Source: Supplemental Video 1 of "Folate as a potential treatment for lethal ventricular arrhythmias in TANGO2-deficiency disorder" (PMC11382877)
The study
The authors make induced pluripotent stem cells (iPSCs) from skin fibroblasts of two patients with TANGO2-deficiency disorder, an inherited disease with episodic cardiac arrhythmias, differentiate them into cardiomyocytes (iPSC-CMs), and compare them with matched control lines.

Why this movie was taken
It is part of the basic characterisation of the lines. It shows TAN016 iPSC-CMs, from a patient with a homozygous deletion of TANGO2 exons 3-9, after differentiation and before replating. Other videos show these cells after replating and adenoviral infection (GFP or wild-type TANGO2), and the second patient line with its gene-corrected control. Single panel; it appears to be transmitted light with no fluorescent marker, so brightness and texture reflect cell shape and thickness only. The black side bars are padding. The exact culture day, frame interval, magnification and scale are not given; many frames in the file are repeats.

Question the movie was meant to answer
What, if anything, do the differentiated cells do without being stimulated, and is it the same across the field and over time?

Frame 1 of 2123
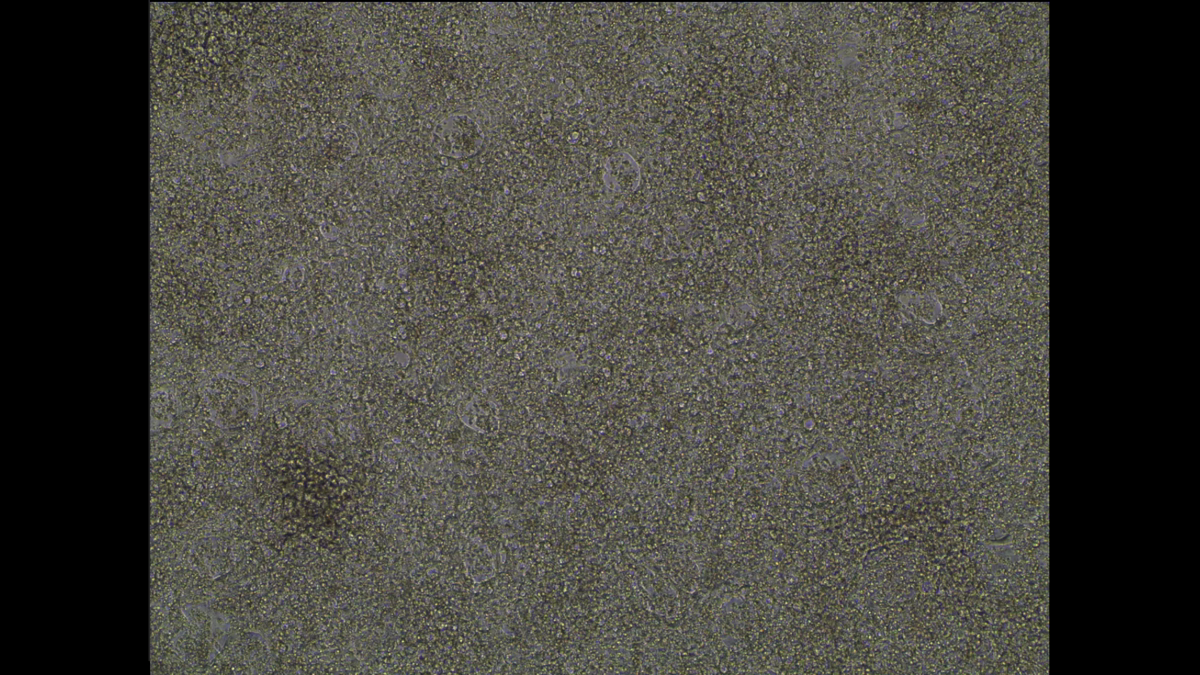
The patient's TANGO2-deficient iPSC-derived cardiomyocytes have formed a dense, nearly continuous sheet, the usual product of monolayer cardiac differentiation before the cells are separated and replated. Cells crowd so tightly that individual borders are hard to trace. Some patches look darker and coarser, probably where cells have piled into thicker mounds, while scattered rounded, smoother-rimmed areas may be thin spots, fluid-filled blisters or flatter non-muscle cells; without a marker, cell identity cannot be settled.

In iPSC-CMs generally, immature pacemaking needs no nerve or electrode: inward currents and calcium cycling from the sarcoplasmic reticulum depolarise the membrane, L-type channels admit calcium, more calcium is released, and sarcomeres shorten. Gap junctions pass the depolarisation on, so a well-connected sheet contracts nearly as one, while poorly coupled or non-muscle patches are silent or dragged passively by neighbours.

The movie asks whether cells lacking TANGO2 exons 3-9, whose patients suffer episodic arrhythmias, still do this unprompted, and how uniformly. One frame shows an intact, confluent sheet but cannot say whether it is at rest or mid-contraction. The evidence to come is texture that shifts and returns; with no control in view, it can show only whether this line beats.

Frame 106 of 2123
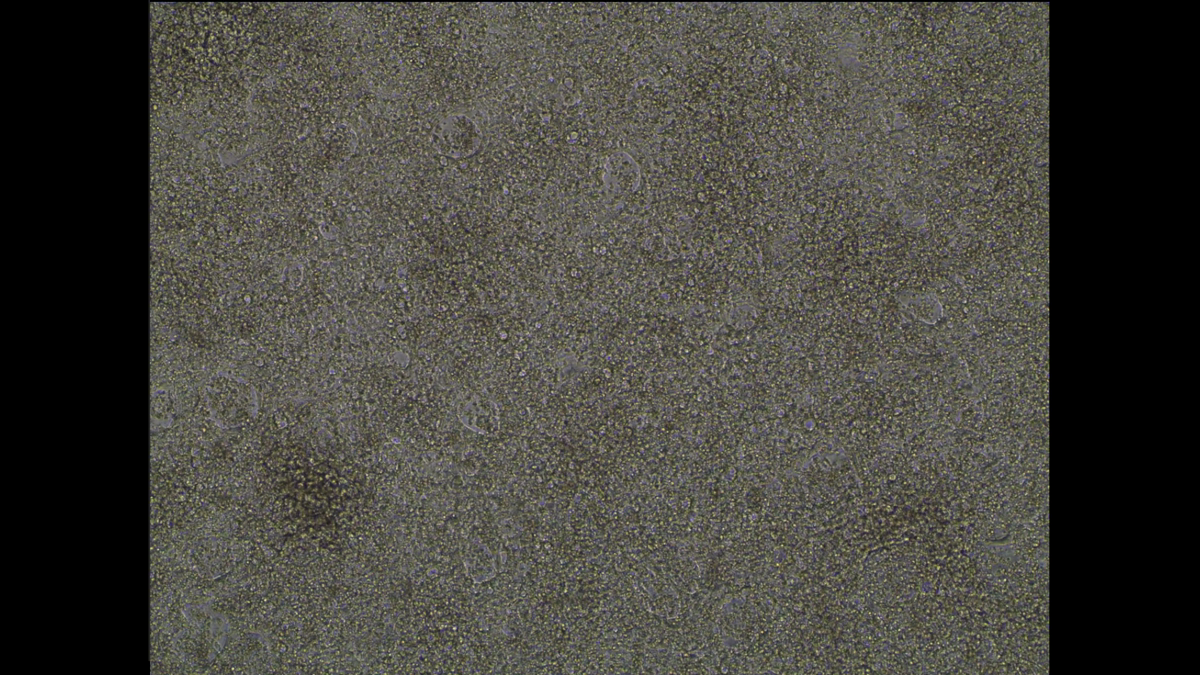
The patient's cardiomyocytes are beating without stimulation, and the beat crosses the sheet as a travelling wave of contraction. Cells around the right-hand mound shorten by about frame 9, and over the next 20 frames the front reaches the left-hand mound and the upper-left patches. Each cell moves only a fraction of its width and recoils. Myocytes ahead of the front are stretched as those behind it shorten, as expected in a sheet that pulls on itself.

The front does not simply leave. One end turns back beside the right-hand patch (about frames 33-49) and re-enters the lower middle of the sheet, which shortens again about 40 frames after its first beat. It then runs to the left-hand mound and reaches the upper-left edge by about frame 100. Excitation has circled once, clockwise, while cells around the upper-middle ring miss that turn, probably because they were blocked or still refractory. Return of one wave to tissue it has already activated is reentry. Voltage is inferred here from contraction, and nothing yet ties the behaviour to TANGO2 loss.

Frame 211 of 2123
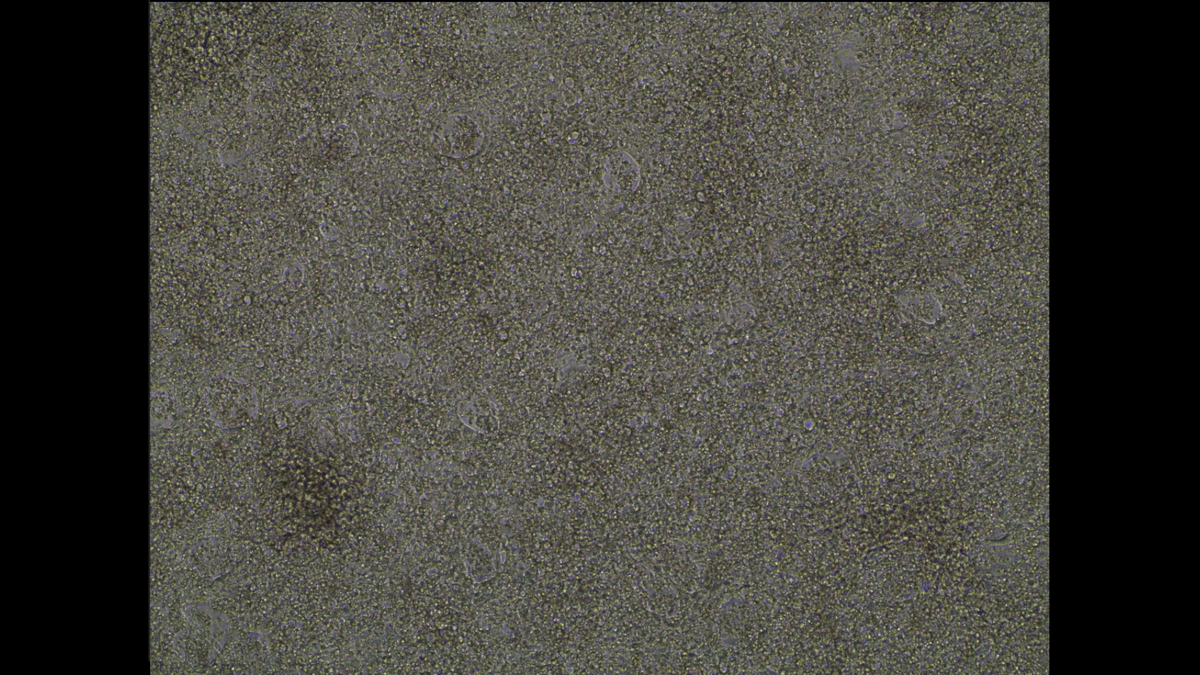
The circling wave ends and the patient's sheet returns to orderly beating. Around frame 105 a new front leaves the right-hand mound while the old one is still crossing the upper-left patches. They meet, motion spreads over the whole sheet, and then it fades, as expected when two waves run into each other's refractory tissue and both die.

After a pause, a fresh front starts beside the right-hand mound near frame 161, about 56 frames after the last one there. It sweeps toward the upper-left patches as a nearly straight line, crossing in roughly 20 frames. That order implies myocytes coupled well enough to pass excitation from neighbour to neighbour, presumably through gap junctions.

A weaker band of motion follows the same path about 40 frames behind, around frames 201-209. It is probably relaxation, moving in the order the cells were activated, which would mean the cells stay shortened for much of each cycle. The starting point lies at or beyond the edge of view, so the pacemaking cells themselves are not seen.

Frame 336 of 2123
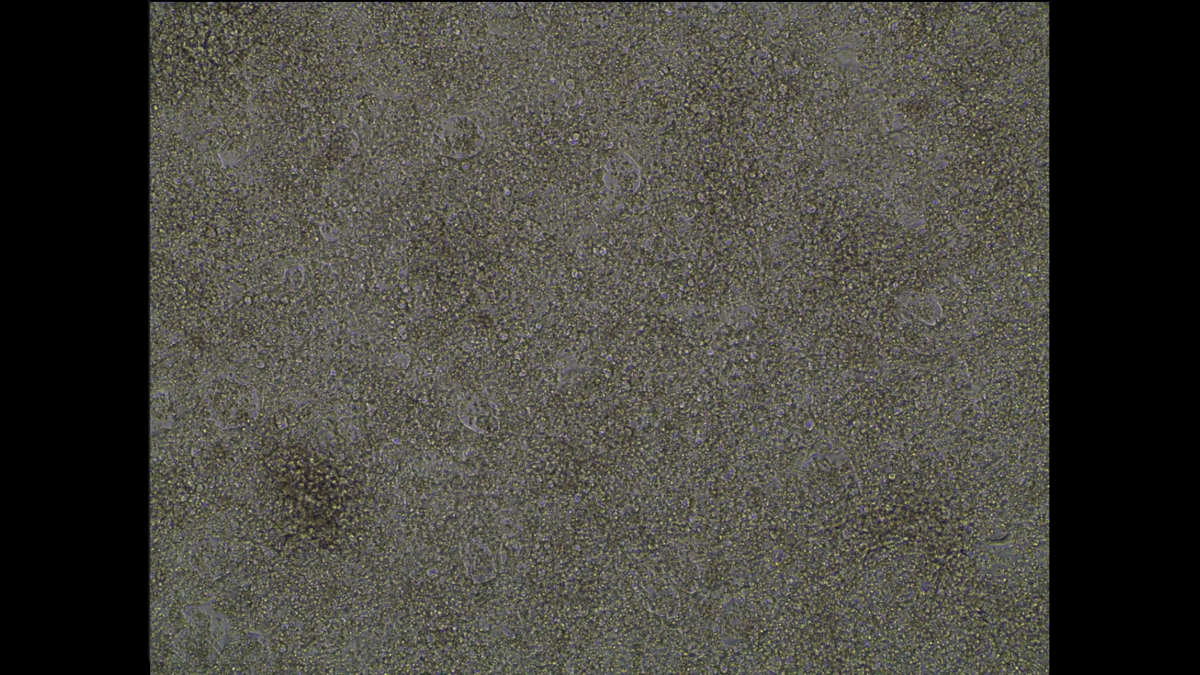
The patient's cardiomyocytes beat regularly through this interval, each beat a contraction wave from beside the right-hand mound toward the upper-left patches. Fronts pass near frames 217-239 and 273-291, and a third is crossing at the end. Cells near the right-hand mound therefore fire at intervals of about 56 and then 48 frames, and nearly every part of the sheet takes part. The steady direction suggests one dominant source at or beyond the same edge.

The wave changes shape from beat to beat. The first front is nearly straight, but the second bends, and its end lags beside the right-hand patch, where cells go on shortening until about frame 309 after the rest have finished. Excitation probably slows or detours there, through tissue that is less excitable, poorly coupled or not muscle. The next wave arrives before much time has passed since that late activation. Such uneven recovery can break a wave in cardiac sheets generally, though this front stays continuous.

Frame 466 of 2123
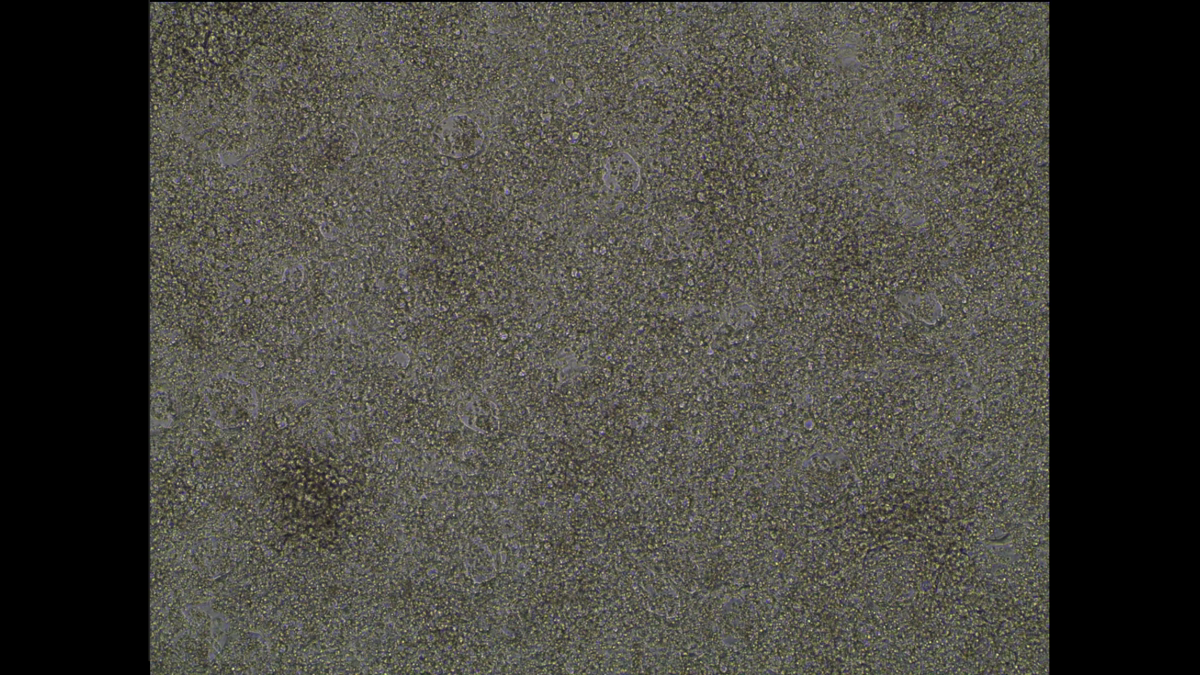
The patient's sheet keeps beating at a similar pace, but the place where the wave enters has moved. After the previous beat clears, the next front appears first beyond the right-hand patch, toward the upper-right corner, near frame 373, with activity at the right-hand mound shortly after. The two merge and sweep toward the left-hand mound and upper-left patches by about frame 393. The following beat, around frames 433-453, starts again beside the right-hand mound.

A changed entry point can mean a second pacemaking group firing early, or late excitation returning from beyond the view after the previous front lagged beside the right-hand patch. Contraction alone does not separate them.

Around frames 405-413, cells along the edge above the upper-middle ring move strongly, but they are lengthening from a deeply shortened state, so this is relaxation or passive stretch rather than an extra beat. Most of the sheet is activated about every 56 frames, so coupling still spreads each beat widely.

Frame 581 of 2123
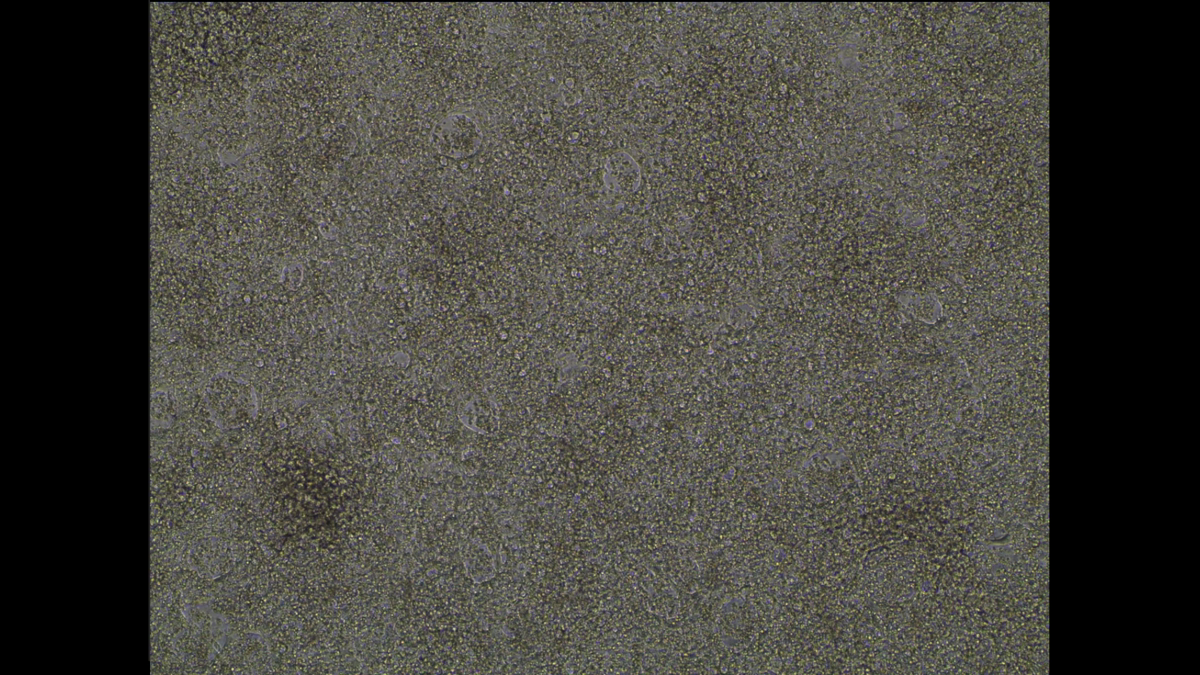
Orderly beating breaks down again and the wave circles in the patient's sheet. The beat near frame 485 starts at the lower edge between the two mounds rather than beside the right-hand mound. It runs over the left-hand mound, past the upper-left patches by about frame 505, and bends toward the right-hand patch by 513. Its end then curls down to the right-hand mound and re-enters the lower middle around frames 517-537, so cells there and at the left-hand mound shorten a second time only 40-50 frames after the first.

The path is clockwise, as in the opening frames, and by frame 581 the front has reached the upper-left edge. Cells around the upper-middle ring miss this turn and are stretched while their neighbours shorten. That is the mechanical signature expected of tissue that is blocked or refractory beside tissue that is active.

The sheet is thus excitable and coupled, but not uniformly recovered. Repetition of the same sense of rotation suggests a fixed feature steering the wave, possibly the tissue beside the right-hand patch.

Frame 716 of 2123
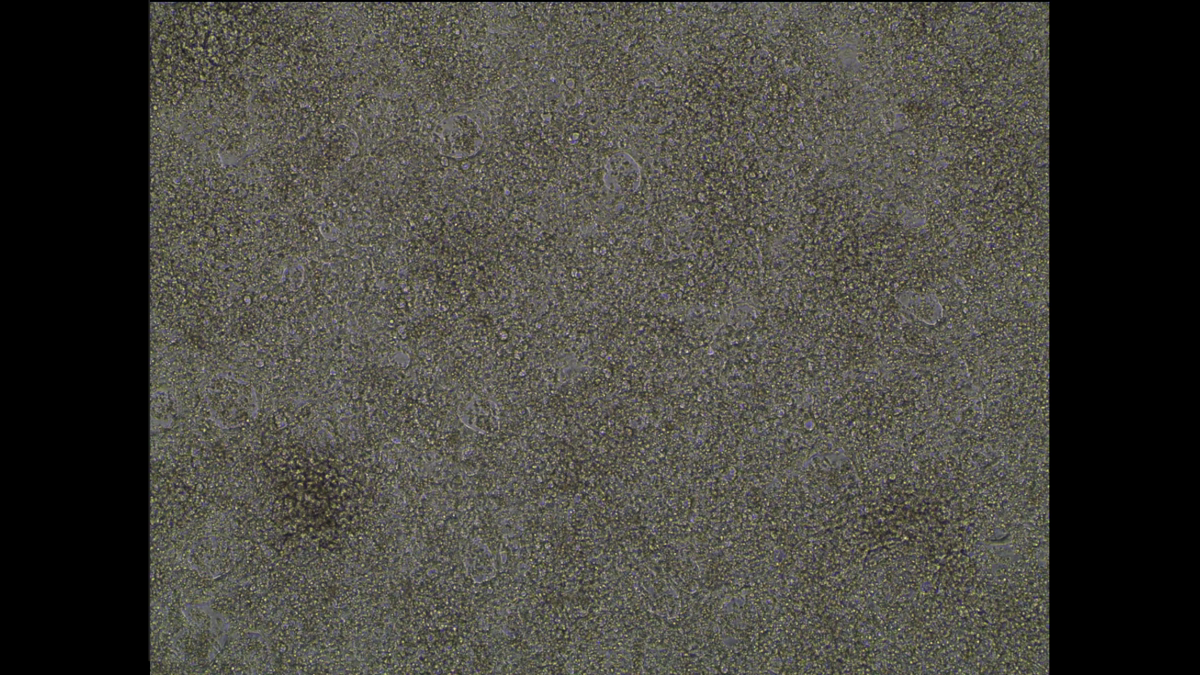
The circling wave burns out and the patient's sheet pauses before regular beating resumes. The front at the upper-left edge runs back across the upper-left patches and along the diagonal toward the left-hand mound by about frame 597, then no new contraction follows for some 55 frames. During the gap a weaker band spreads from the upper-left edge inward, around frames 617-637. It follows the order in which those cells had shortened, so it is probably their relaxation.

Near frame 653 shortening begins together along the right-hand side, and by 657 also at the upper-left edge, and the two fill the sheet almost at once. A quiet phase follows, and by frame 709 a new front is leaving the right-hand mound in the usual direction.

Because the preceding turn missed many cells, most of the sheet waits more than 84 frames between beats here, against a usual 56. Irregularity is therefore local: cells at the lower edge fire early while those near the upper-middle ring skip. Whether a pacemaker or returning excitation restarts the sheet cannot be told.

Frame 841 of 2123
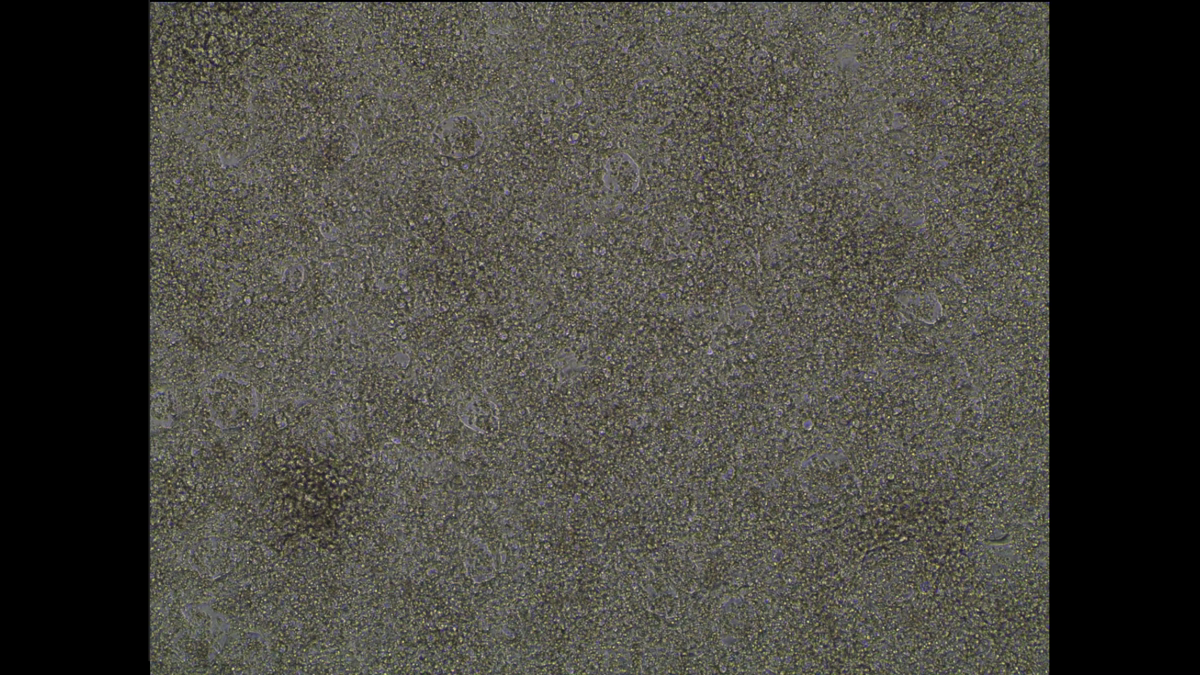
Regular beating is restored for about two cycles. Fronts leave the right-hand mound and reach the upper-left patches near frames 709-725 and 769-787, about 60 frames apart, each followed by a quiet sheet and a weaker, probably relaxing, band. Most of the field shortens once per wave, so the cells are again acting as one coupled tissue with a single apparent source.

The third beat is different. It begins along the lower edge near frame 821 and spreads up through the left-hand mound toward the upper-left patches and the upper-middle ring, but cells around the right-hand patch do not join it at first. By frame 841 the front has a free end beside that unactivated region and is bending toward it. A wave with a free end tends to curl, because excitation spreads sideways round the block. The blocked cells had shared in the previous wave, so slow recovery or weak local coupling could explain it. No external event is visible to account for the change.

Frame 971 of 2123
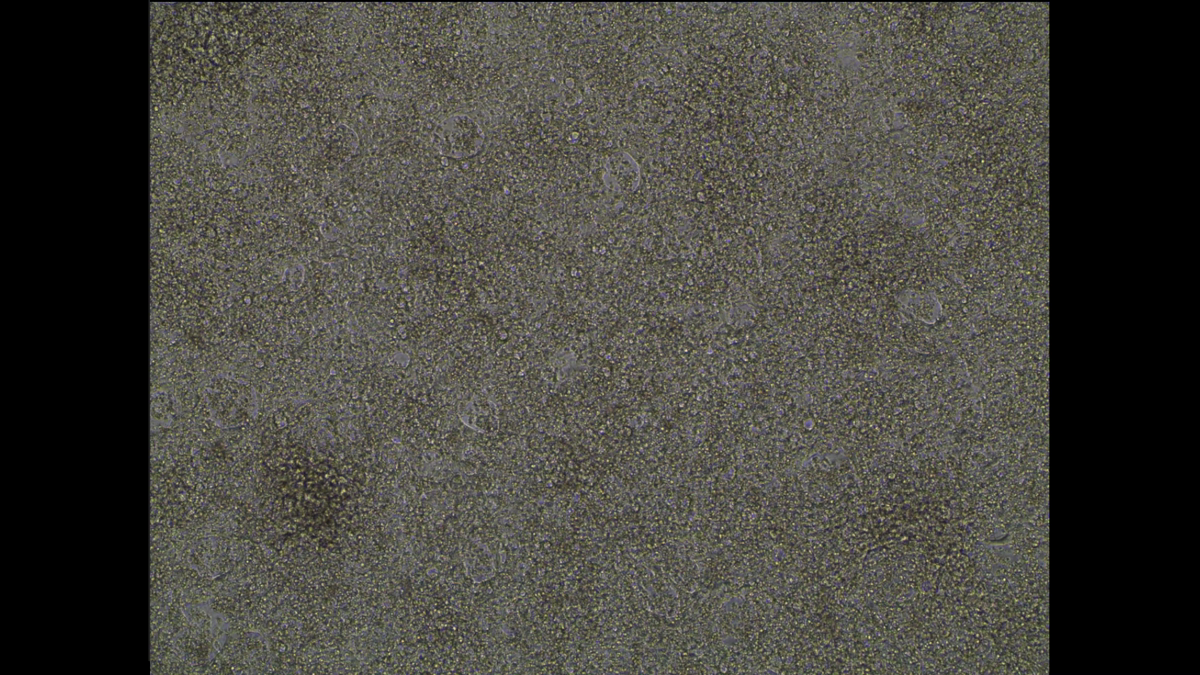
The free end curls into a full clockwise turn, the third such episode. Cells beside the right-hand patch shorten around frame 849, then those at the right-hand mound and in the lower middle by 861-869, the left-hand mound by 877 and the left edge by 885-897. The lower middle therefore beats about 40 frames after its previous beat, against a usual 56, while the region around the upper-middle ring does not contract on this pass.

Near frame 921 the next front leaves the right-hand mound as activity persists at the upper-left edge. Shortening fills the sheet from both sides by 925, and the rotation ends. A quiet spell follows, with a weak band near frame 961 that is probably relaxation.

The match to the opening episode in path, sense and ending argues for the same vulnerable region being involved each time. Collision with a wave from the usual source looks like what clears the sheet, since that wave leaves no excitable gap for the old one to enter. By the end a new front is crossing from the right-hand mound.

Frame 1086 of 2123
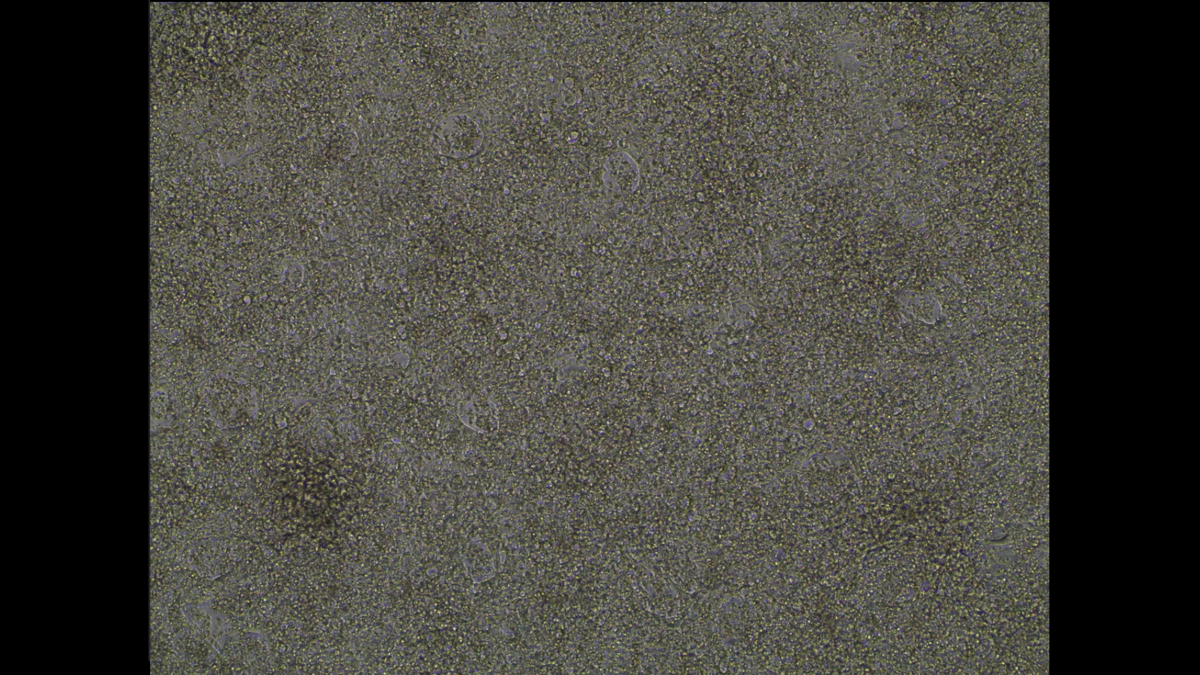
The patient's cardiomyocytes now beat in their most orderly fashion so far. Contraction waves leave the right-hand mound and reach the far upper-left edge near frames 973-991 and 1033-1047, about 56 frames apart, and a third is starting as the interval ends. Nearly all of the sheet shortens with each, and each crossing takes roughly 15-20 frames, so conduction occupies about a third of a cycle and cells at opposite corners are never quite in phase.

Between fronts the sheet falls quiet, then a weaker band sweeps the same way just before the next beat. Cells move in the opposite sense then, drifting away from the source because those near it lengthen first while those farther on still pull. This fits relaxation passing through in order of activation, and suggests that the rest period is short.

The mounds and smooth-rimmed patches do not stop these waves. So the same tissue that allowed circling earlier can conduct normally, and the block is conditional on timing rather than permanent.

